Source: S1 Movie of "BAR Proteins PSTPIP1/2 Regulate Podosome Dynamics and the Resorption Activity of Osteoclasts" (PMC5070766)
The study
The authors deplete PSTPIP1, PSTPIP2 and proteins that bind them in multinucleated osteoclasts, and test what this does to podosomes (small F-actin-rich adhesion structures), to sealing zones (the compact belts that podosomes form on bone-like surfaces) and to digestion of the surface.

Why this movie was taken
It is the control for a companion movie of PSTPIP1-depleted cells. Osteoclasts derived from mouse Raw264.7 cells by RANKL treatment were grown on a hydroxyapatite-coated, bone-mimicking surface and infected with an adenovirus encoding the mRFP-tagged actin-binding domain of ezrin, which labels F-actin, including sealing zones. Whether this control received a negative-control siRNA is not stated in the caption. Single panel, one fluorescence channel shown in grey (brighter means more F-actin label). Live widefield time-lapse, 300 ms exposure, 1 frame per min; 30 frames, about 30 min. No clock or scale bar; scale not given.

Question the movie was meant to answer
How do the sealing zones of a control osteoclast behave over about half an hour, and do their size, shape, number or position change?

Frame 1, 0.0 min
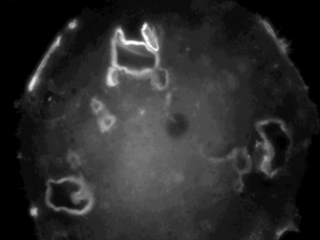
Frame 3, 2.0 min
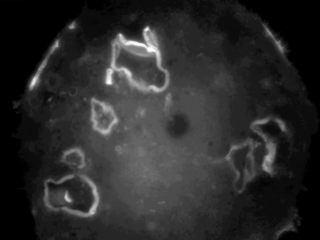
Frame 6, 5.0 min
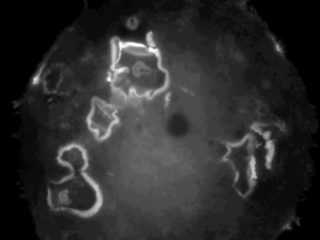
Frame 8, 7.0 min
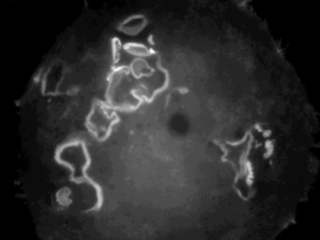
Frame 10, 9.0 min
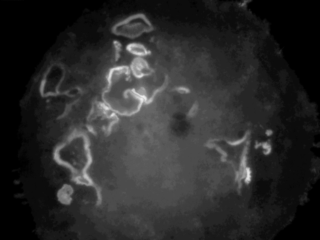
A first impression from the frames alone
New belts may retrace the outlines of belts lost earlier. Seen: the lower-flank belt of about 3-7 min, with its smooth inward wall and necked upper lobe, is lost. At 23-25 min an unrelated new ring grows into a belt whose inward wall lies close to the old position, again with a necked bulge above. On the opposite flank, the angular zone with an inward-pointing actin arm at 0-7 min is replaced by a long belt. Walls with a similar arm and jagged outline then reappear near the original place at 24-29 min. Inference: the substrate or the cell may hold a memory of preferred belt lines, so turnover would repeat a template instead of exploring freely. Limited space between thick cell body and margin could give the same resemblance.

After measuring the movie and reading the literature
A new osteoclast belt retraced a lost one
In one control osteoclast, one actin belt that had gone from its line for about 8 to 12 minutes was replaced by a new belt whose inner wall returned to the same line within about a pixel; why it did so is untested.

What cannot be tested comes first: the movie has no image of the mineral surface, adhesion or cell thickness, and shows one return per site, so it cannot say why a belt comes back. What is seen is narrower than first proposed: one clear return on one of two named flanks, in one control cell.

Osteoclasts seal themselves to bone with actin belts that in control cells come and go within minutes. On the lower flank a belt fades around frames 9-11, and in frames 12-19 its line carries no actin ridge. A small ring appears at frames 21-22, already touching the old line, and grows away from it. By frame 28 the inward wall lies within one pixel of its frame-8 position at five of five rows. Overlap falls to the level of displaced masks at lags of 7-13 min, then rises to three times that level at 22 min (0.40 against 0.13). No rotation tried reaches half the observed match (0.21 against 0.46). The neck is repeated; the roof of the bulge and the outward walls are not.

The right flank resembles its earlier self by eye, but 0.37 barely exceeds the best rotation (0.33) and some shifted masks match better. Central arcs return by eye, yet the strict test found no match. Over the whole cell the early-late match peaks at zero shift (0.187; highest displaced 0.150), but without the lower flank the margin is 0.154 against 0.150.

No other movie clearly repeats it. Of two controls able to test it, S6 is weak and S11 negative. S8 and S9 lack usable belts; S2 belts never leave.

A boundary already present is my favoured inference (about 60%). Sealing zones are known to stop at adhesive gaps and neighbouring rings (PMC3230604), and dorsal actin ruffles recur in place (PMC4289068). A brightness step lies on the line in frames 18-20, but averaged over frames 12-20 it is no stronger than nearby, and the ring was born at the line, so arrest was not witnessed. A mark left by the first belt (15%) predicts the same picture.

The source paper shows stills of this movie and plots diameters, which drop position; I found no mention of retracing. Figs 3 and 4, the parallel controls, were read by caption only. Imaging the coat before and after several cycles would decide: return to lines present before the first belt means boundaries, return only to lines belts have made means memory.

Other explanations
1. Lasting mark left by the first belt (etched lip, matrix or adhesion residue), true memory: about 15%. For: a vacated line is re-used to about 1 px and the ring is born touching it. Against: a pre-existing boundary predicts the same; one return event cannot separate them; minutes are short for a pit (inference).
2. Residual structure seeding the new ring: about 10%. For: faint specks persist near x about 85 in frames 11-19. Against: they are not on the wall line, where the ridge is near zero.
3. Coarse confinement between cell body and margin: about 10% for the lower flank, likely sufficient for the right flank. Against, lower flank only: nearby shifts and rotations lose the match.
4. Chance or selection: about 5% for the lower flank, which was picked because it looked alike; larger for the right flank and S6. Against: whole-cell overlap, not picked, peaks at zero shift, though that excess is thin without the lower flank.
5. Drift, splice or persistent dim belt: not supported.

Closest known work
Nearest, PMC3230604 (opened by keyword passages): Raw264.7 osteoclasts on patterned glass; sealing-zone expansion is arrested at adhesive discontinuities, neighbouring rings and cell edges. Same: walls are held at fixed local limits. Differs: imposed barriers; no belt returning after loss in the passages read.
PMC4289068 (opened by passages): circular dorsal ruffles in fibroblasts reappear periodically at the same position, stall near edges, avoid the nucleus. Same: recurrent actin rings in a bounded region. Differs: dorsal, not adhesive; 5-6 min intervals.
PMC5482982 (opened by passages): time-lapse of osteoclasts whose sealing zone moves while resorbing. Differs: no vanished-and-returned belt in passages read.
PMC3827903 (abstract only): the actin ring attaches to the wall inside an existing trail, so old relief positions a belt. PMC5481797 (abstract only): bistable fronts in dorsal ruffles. PMC5979552 (search hits were references only).
Left as new: one observed case of a sealing-zone wall re-occupying a vacated line within about a pixel. Its ingredients (recurrence, arrest at limits) are known.

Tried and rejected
Low-threshold ridge mask (13-18% of the frame): dropped, static texture inflated zero-shift overlap; repeated with a strict mask. Centre recurrence: zero match with the strict mask, visual only. Brightness edge at the wall line: not specific when averaged over frames 12-20, but a step of 9-12 centred on the line in frames 18-20; inconclusive. Return-fraction test favours return in most movies, even S2 where belts barely move, so it mostly reflects flicker and is not used. S6 tile peaks rest on 15-25 pixels and overlapping tiles; downgraded after viewing. Not done: surface maps, several cycles, smooth against patterned coats (need new experiments). Searches found no report of retracing, openly licensed abstracts only.

